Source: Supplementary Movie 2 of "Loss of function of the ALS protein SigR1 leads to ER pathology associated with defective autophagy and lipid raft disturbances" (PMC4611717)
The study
The authors reduce SigR1, an ER chaperone, with shRNA in cultured cells and examine organelle structure, autophagy, membrane traffic, lipid rafts and calcium.

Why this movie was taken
It belongs to the fluorescence recovery after photobleaching (FRAP) test of ER-to-Golgi transport. COS-7 cells express VSVG-GFP (shown in grey), a temperature-sensitive viral cargo protein held in the ER at 40-42 °C and able to leave for the Golgi at 32 °C, the imaging temperature. A 405 nm laser bleaches a small area (about 3.84 µm across) with fixed settings. The figure legend says Golgi fluorescence was bleached; the methods say peripheral ER. Four panels: control shRNA (top left), SigR1 shRNA (top right), and the ER stressors thapsigargin, 5 µM (bottom left), and tunicamycin, 10 µM (bottom right). Widefield imaging, one frame per second; the clock runs 00:00 to 04:59 (min:s). Scale bar 10 µm. The moment of bleaching is not stated.

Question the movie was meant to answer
How does VSVG-GFP fluorescence in the bleached area change over time in each of the four conditions?

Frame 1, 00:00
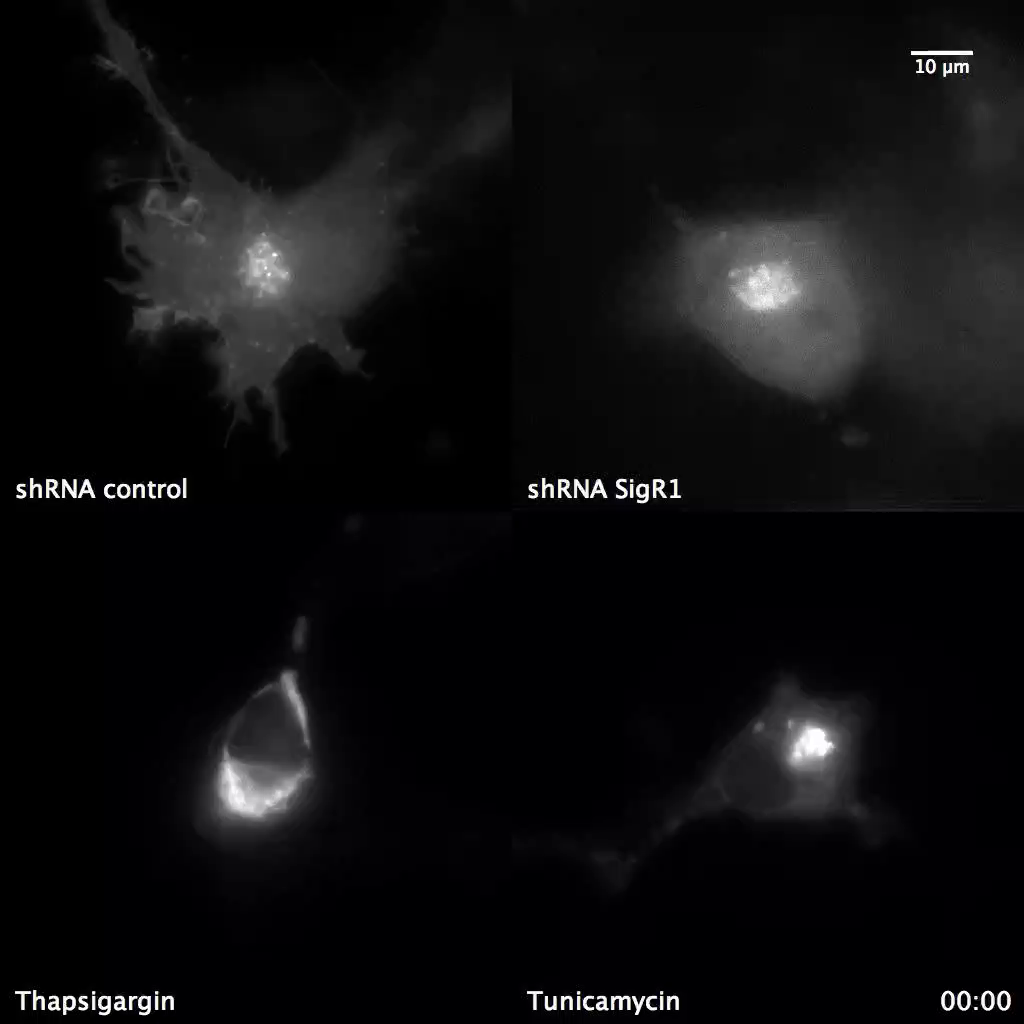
VSVG-GFP reports the early secretory pathway in these COS-7 cells. At 40-42 °C the cargo misfolds and stays in the ER. At 32 °C it folds, leaves from ER exit sites in COPII-dependent carriers, moves along microtubules to the juxtanuclear Golgi, and then goes on to the plasma membrane. If bleaching destroys GFP in the Golgi, returning signal would mostly report new cargo arriving from the ER, plus exchange with any unbleached Golgi; in peripheral ER it would mainly report diffusion within the membrane. The sources disagree on the target, so where signal drops will matter.

Export is already under way in at least three cells. The control has concentrated cargo in a punctate juxtanuclear Golgi, and its lit filopodia and ruffled edges suggest that some has reached the surface. The SigR1-depleted cell also has a bright Golgi cluster, over a diffuse haze that is probably ER, surface and out-of-focus signal. The tunicamycin cell holds a compact, very bright Golgi-like mass, so blocking N-glycosylation has not prevented all export. The thapsigargin cell instead keeps VSVG-GFP in a crescent and rim around a dark nucleus, without a distinct Golgi, probably reflecting ER retention after calcium-store depletion, although a crowded Golgi could lie within the crescent. No bleached area is evident yet, and brightness here cannot give transport rates.

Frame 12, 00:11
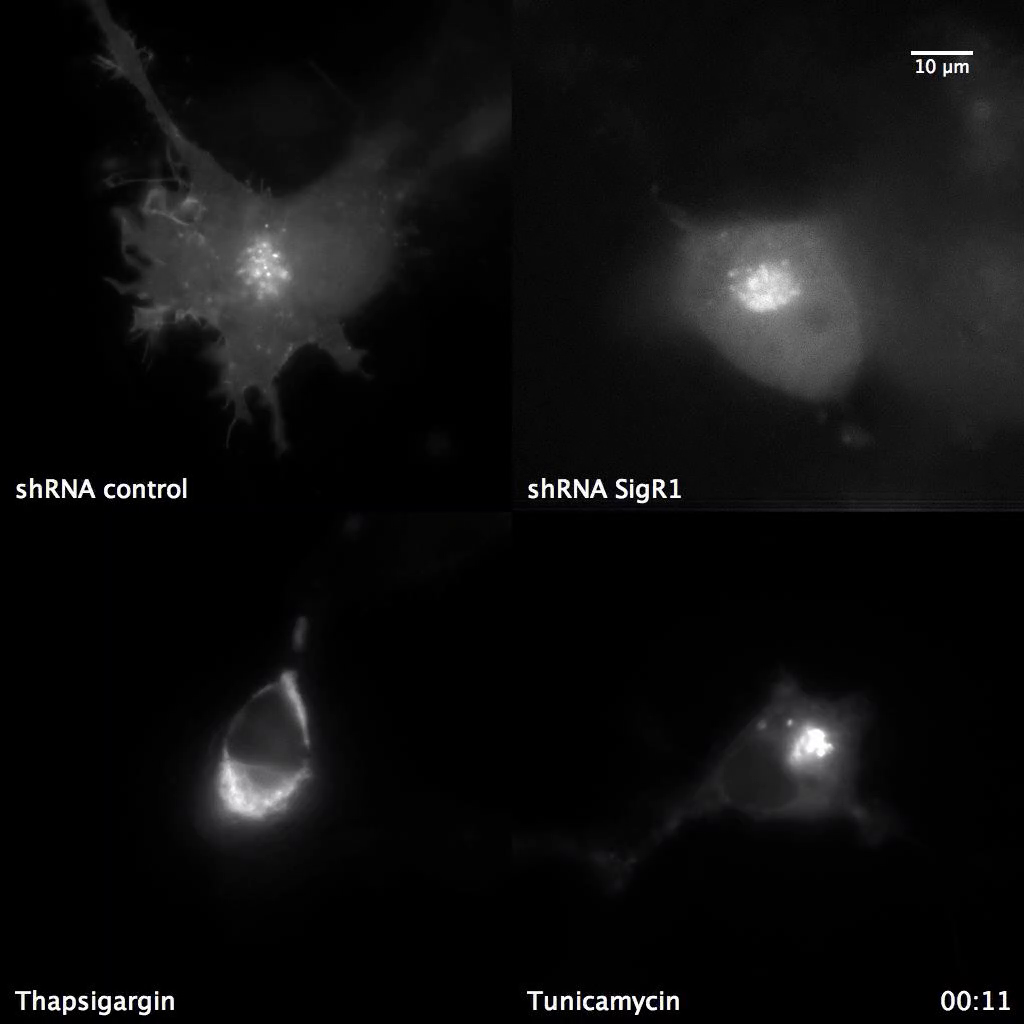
VSVG-GFP keeps the same distribution in all four cells over these 11 seconds. The control, SigR1-depleted and tunicamycin cells hold their juxtanuclear Golgi pools, and the thapsigargin cell keeps its perinuclear crescent and rim. No patch of Golgi or peripheral ER clearly loses signal, so this stretch is probably the pre-bleach baseline.

Most puncta around the Golgi shift only slightly, but one in the control cell is setting off: it rests against the Golgi until about 00:09, then moves more than 1 µm outward in two seconds. That speed points to a motor pulling a carrier along a microtubule, although its identity, as a post-Golgi carrier, an endosome or an outlying Golgi element, cannot be read from VSVG-GFP alone. In the tunicamycin cell, the outer of two puncta creeps slightly toward the inner one.

A steady Golgi pool therefore does not mean traffic has stopped: arrival may roughly balance departure, or the flux may be too small to show against so much stored cargo.

The Golgi clusters span roughly 7-11 µm, so a 3.84 µm bleach there would spare much of each one, and that neighbouring cargo could contribute to recovery alongside new ER export.

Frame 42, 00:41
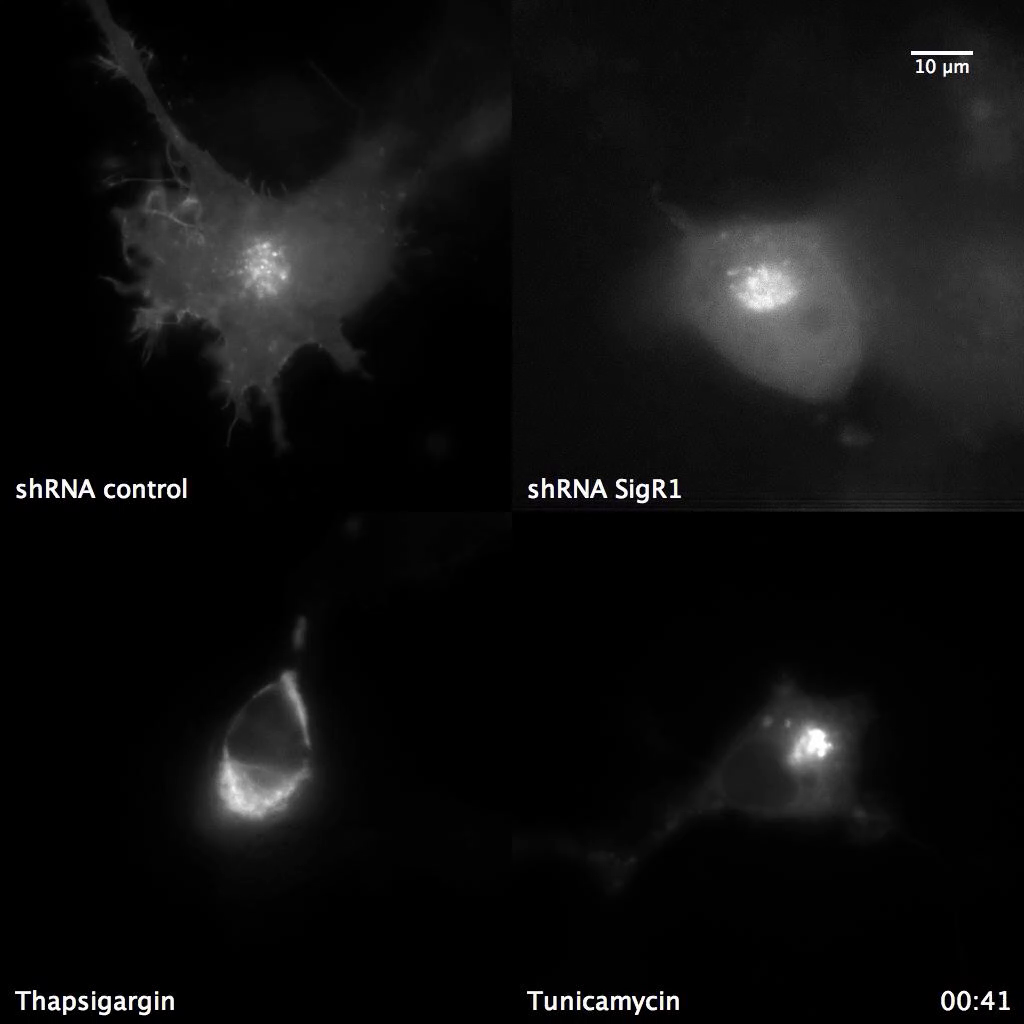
The control cell's cargo is visibly mobile around its Golgi. The punctum that set off before 00:11 continues outward, covering about 4 µm in five seconds (roughly 0.8 µm/s) by 00:14, then fades, probably by leaving focus. A similar spot brightens near there at about 00:21 and travels back to the Golgi edge by 00:29. If it is the same object, it has reversed, as expected of a carrier shared by opposing motors, which drive bidirectional motility between ER and Golgi in other work (PMC4021352). The control Golgi also remodels slightly, its puncta giving way to a finer, closer-packed cluster, although a small focus change could look similar. Its filopodia and ruffles change shape, as expected from actin turnover in a live cell edge.

The SigR1-depleted Golgi keeps its place with only small changes among its outlying puncta. The thapsigargin crescent stays put, consistent with retained cargo. In the tunicamycin cell the Golgi mass persists, while the outer of its two nearby puncta creeps toward the inner one over tens of seconds, more like slow membrane drift than a sustained motor run.

None of the four cells shows a lasting local loss of VSVG-GFP or a clear refilling. My pre-bleach reading is therefore less certain: the cells may still be awaiting the bleach, or it may have come before the first frame or been too shallow to see here.

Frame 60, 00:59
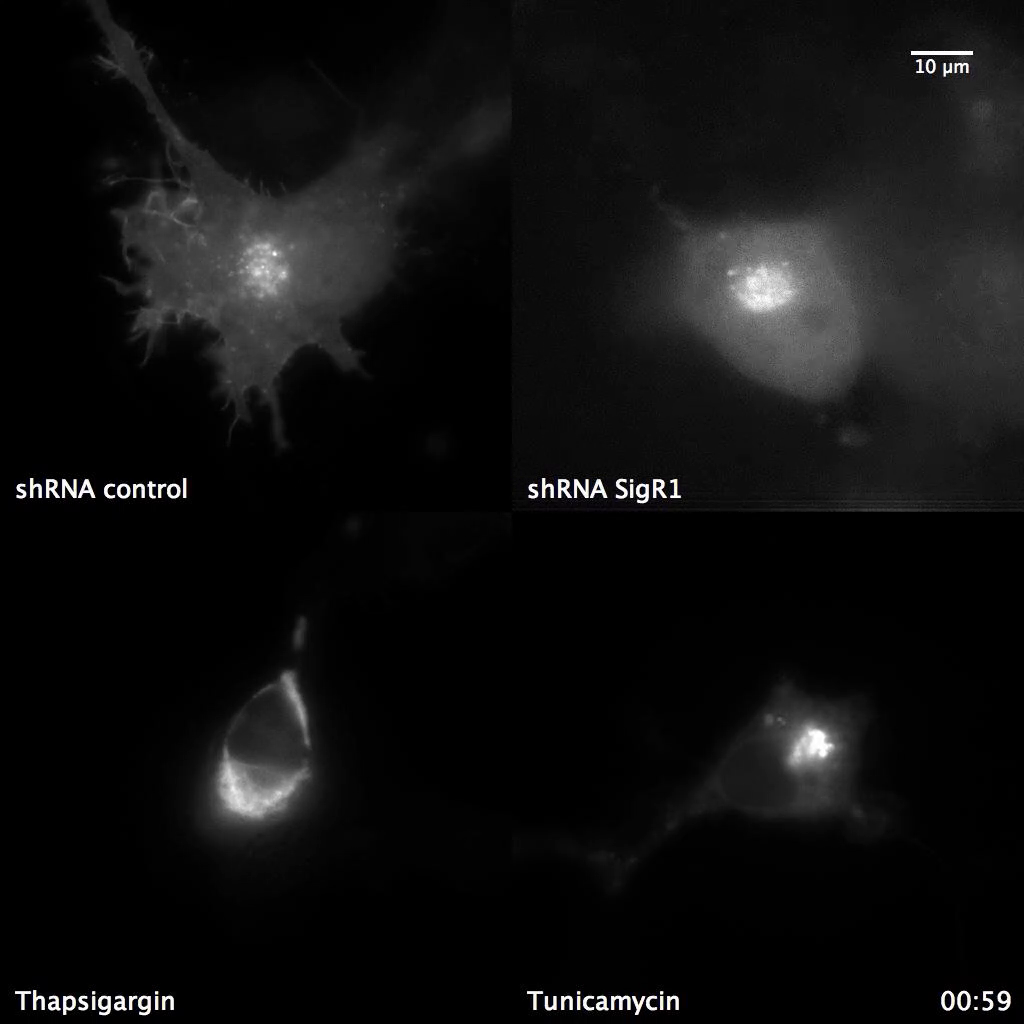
The tunicamycin cell shows the clearest change: the VSVG-GFP punctum nearer its Golgi, steady until about 00:50, shifts roughly 1.7 µm within about four seconds, away from the Golgi and toward its outer neighbour, then stops beside it. This short step could be a brief motor-driven run along a microtubule or an outlying Golgi element being tugged. The two puncta remain separate, so fusion is not shown.

The control Golgi again resolves into discrete puncta, some just outside the main cluster. That partly reverses the finer packing seen at 00:41, so either its elements rearrange continually or focus has drifted. The SigR1-depleted Golgi and its surrounding haze hold steady, and the thapsigargin crescent keeps its shape.

Over this first minute the two drug-treated cells have faded by roughly 10-15%, mostly early, while the control and SigR1-depleted cells have not. Imaging light probably bleaches the drug-treated cells faster, so slow fading there should not be read as cargo leaving. No cell shows a local bleach or refilling, so recovery still cannot be compared.

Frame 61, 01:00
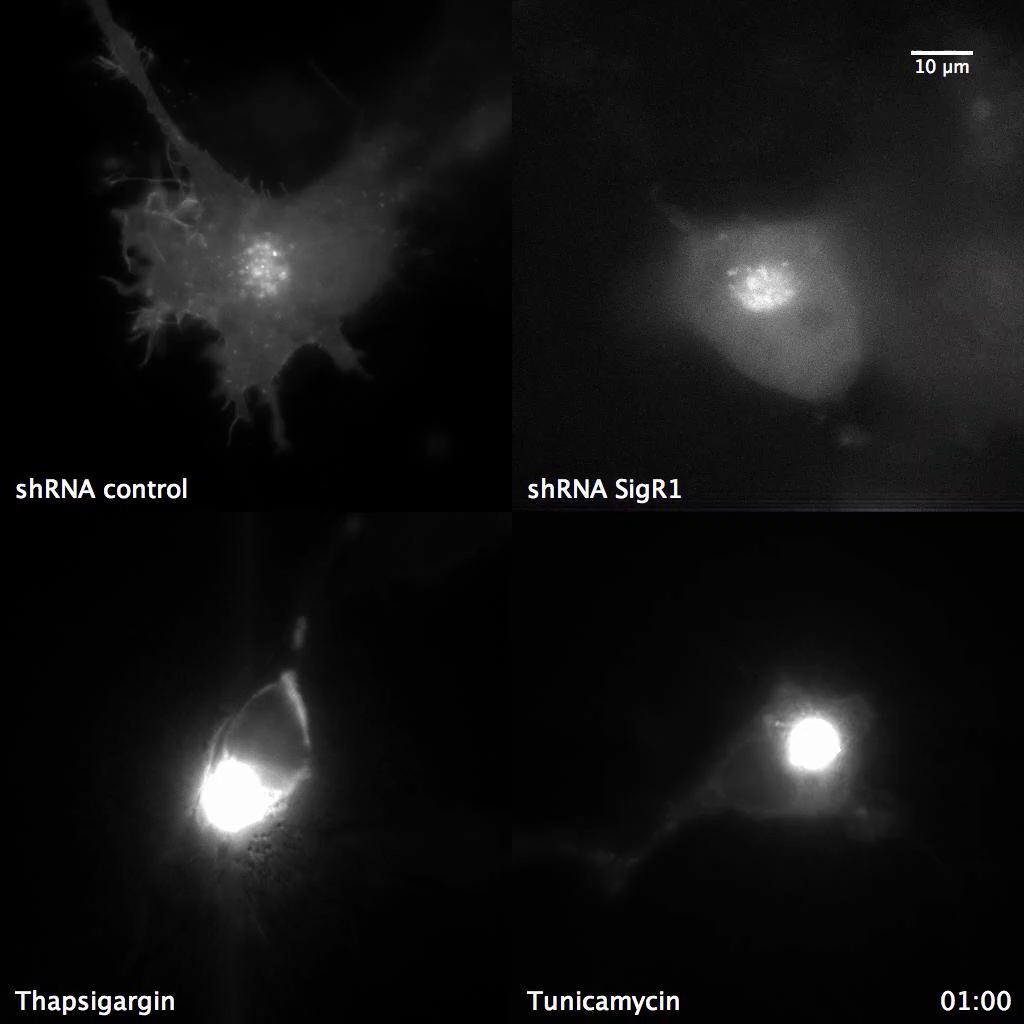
The tunicamycin and thapsigargin cells are now receiving the 405 nm bleaching pulse. Within one second a saturated disc covers the tunicamycin cell's Golgi mass and one side of the thapsigargin cell's perinuclear crescent. No cargo delivery could fill an area so fast; the disc is probably GFP excited by the laser plus scattered light, which also lights nearby cell edges. Bleaching is therefore probably under way, but the glare hides how much VSVG-GFP is being lost.

The target is juxtanuclear in both cells, which favours the legend's Golgi over peripheral ER. In the thapsigargin cell, though, the crescent may be largely ER, so its recovery could mix membrane diffusion with Golgi delivery. The saturated disc spans about 8 µm in the tunicamycin cell and 11-12 µm in the thapsigargin cell, but glare prevents it from defining the bleached area.

The control and SigR1-depleted Golgi remain without a flash or clear loss. For the two treated cells, my original pre-bleach reading now looks right, resolving the doubt raised at 00:41.

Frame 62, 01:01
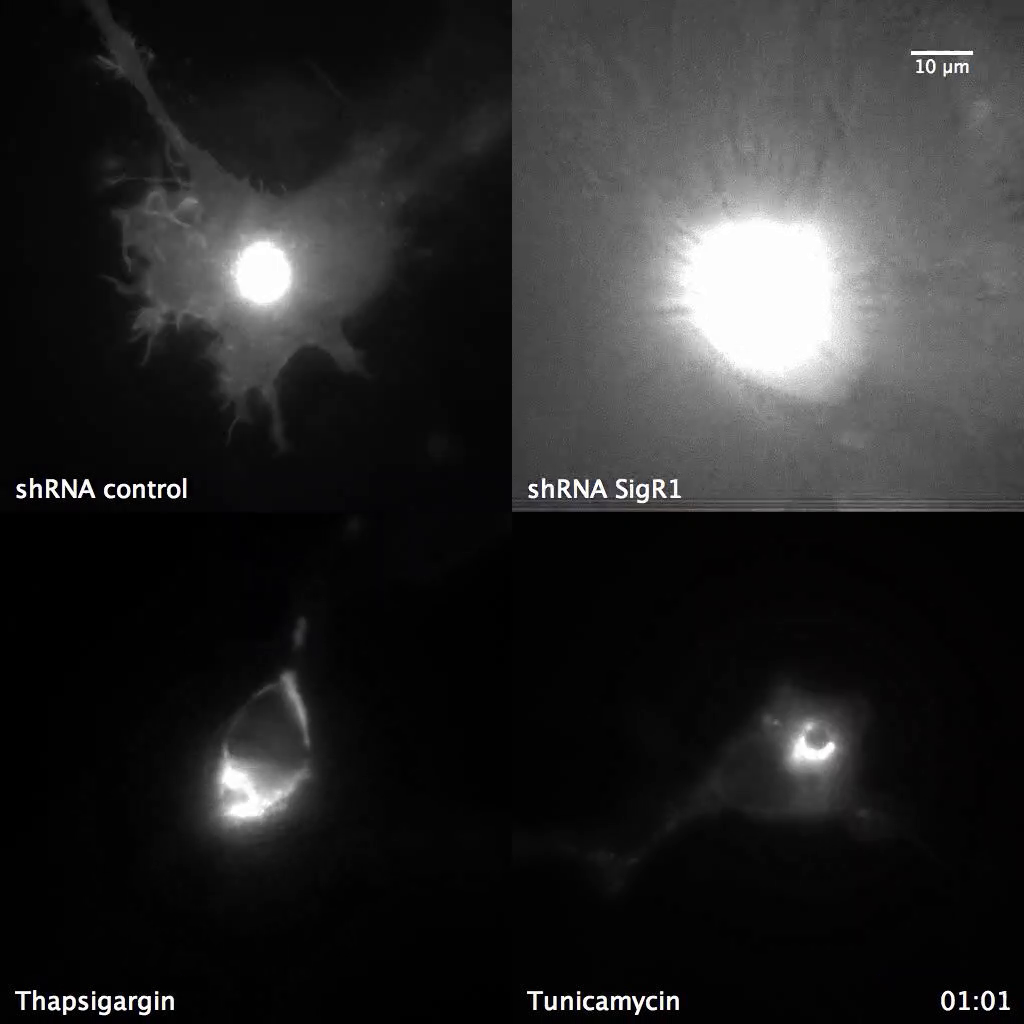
The tunicamycin cell's Golgi now holds a pool of VSVG-GFP that no longer fluoresces: as the flash weakens, a dark hole about 4 µm across, close to the stated bleach size, opens in the formerly solid mass. Cargo has probably been photobleached there, since export could hardly empty so sharply bounded an area in a second. The Golgi around the hole forms an incomplete ring that is brighter than before the pulse, so laser light is probably still exciting it, and how much unbleached cargo it holds cannot yet be judged. Whatever survives there could later feed recovery alongside ER export. The hole's sharp edge shows that lateral exchange has not yet blurred it.

The thapsigargin crescent is now notched and uneven, consistent with partial bleaching, though the lost patch is harder to delimit.

The control and SigR1-depleted cells are flashing one second later, both over their Golgi. All four targets are therefore juxtanuclear, favouring the legend, and recovery must be timed separately for each cell. The SigR1-depleted cell's broader glare probably reflects contrast stretched for a dim cell, not a stronger bleach.

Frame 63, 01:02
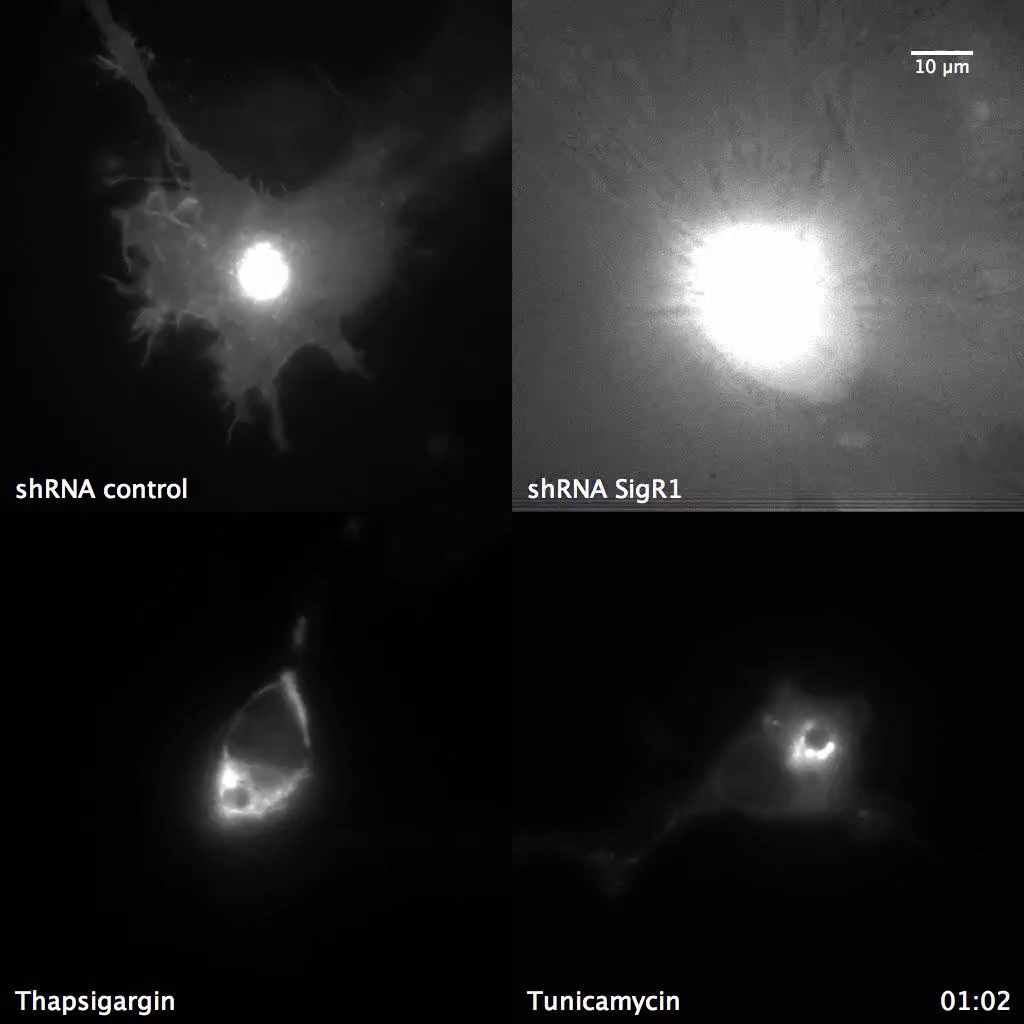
The thapsigargin cell now has a clearly bounded pool of photobleached VSVG-GFP: the notch seen a second ago has deepened into a round hole about 4 µm across within its perinuclear crescent, close to the stated bleach size. The crescent around it dims too, probably because leftover laser-excited light has gone, though bleached cargo mixing outward could contribute. The hole retains some grey signal, which could be out-of-focus cargo, incomplete bleaching or very early exchange. How quickly its edge blurs may help tell diffusion through continuous ER from slower, carrier-based delivery, but one second is too short to judge.

The tunicamycin cell's Golgi hole stays dark and sharply bordered, so neither the surrounding ring nor incoming carriers have visibly refilled it.

The control and SigR1-depleted Golgi remain under saturated discs that have shrunk only slightly, so their pulse is probably still ending and the bleached pools cannot yet be seen.

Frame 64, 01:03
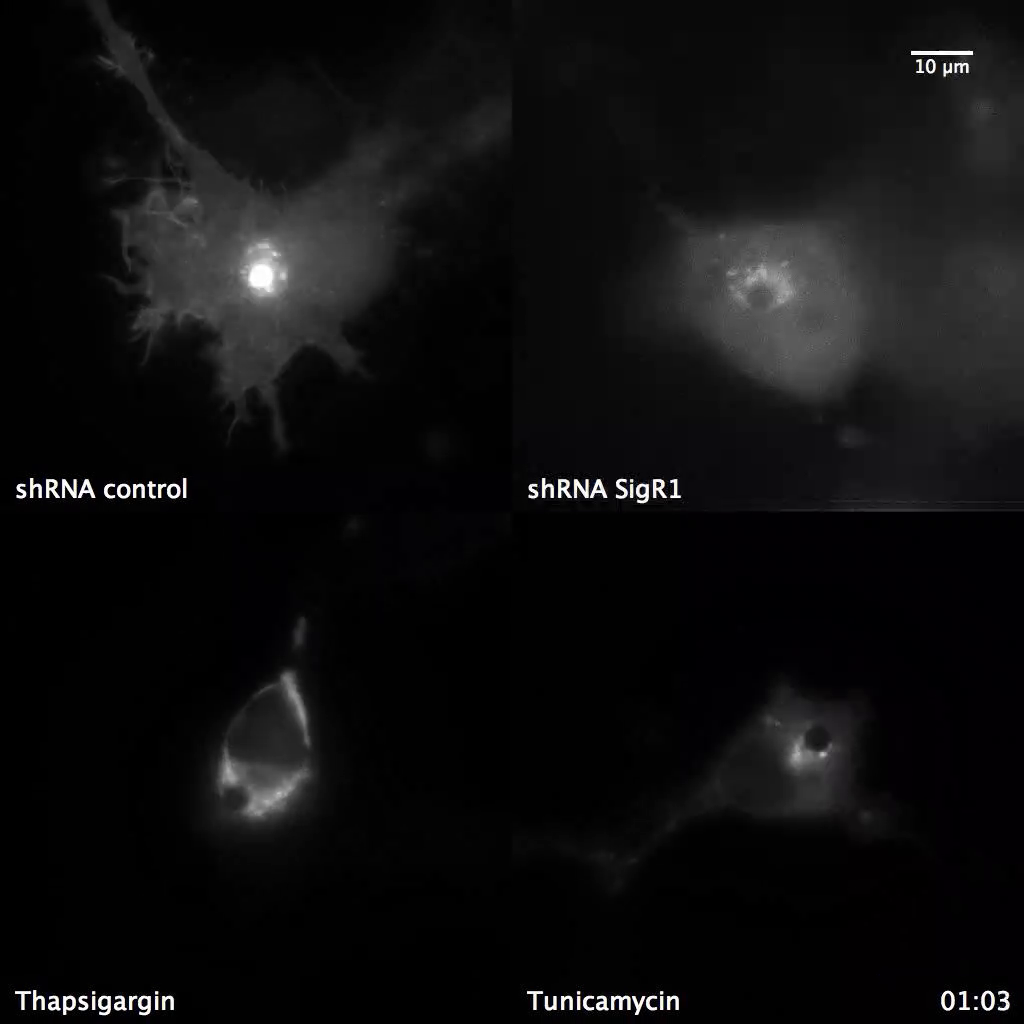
The SigR1-depleted cell now has its own pool of photobleached VSVG-GFP. As the flash ends, a round hole about 4 µm across appears in its juxtanuclear Golgi, bordered by puncta that still fluoresce and could feed recovery. The hole looks shallow, probably because widefield haze from cargo above and below fills it, so its grey level should not be read as early refilling.

The control Golgi is still lit by the pulse, now a saturated spot about 3.5 µm wide among unbleached puncta. Its bleached pool is not yet visible.

The tunicamycin and thapsigargin holes have darkened rather than recovered, and neighbouring membrane has dimmed too, so their pulses were probably still fading. Around both holes the membrane is now more than a third dimmer than before the pulse, so bleaching reached beyond the target and the reserve able to refill it has shrunk. In the tunicamycin Golgi that reserve is mainly a bright remnant on one side. Both holes keep sharp edges, with no visible sign of rapid exchange so far.

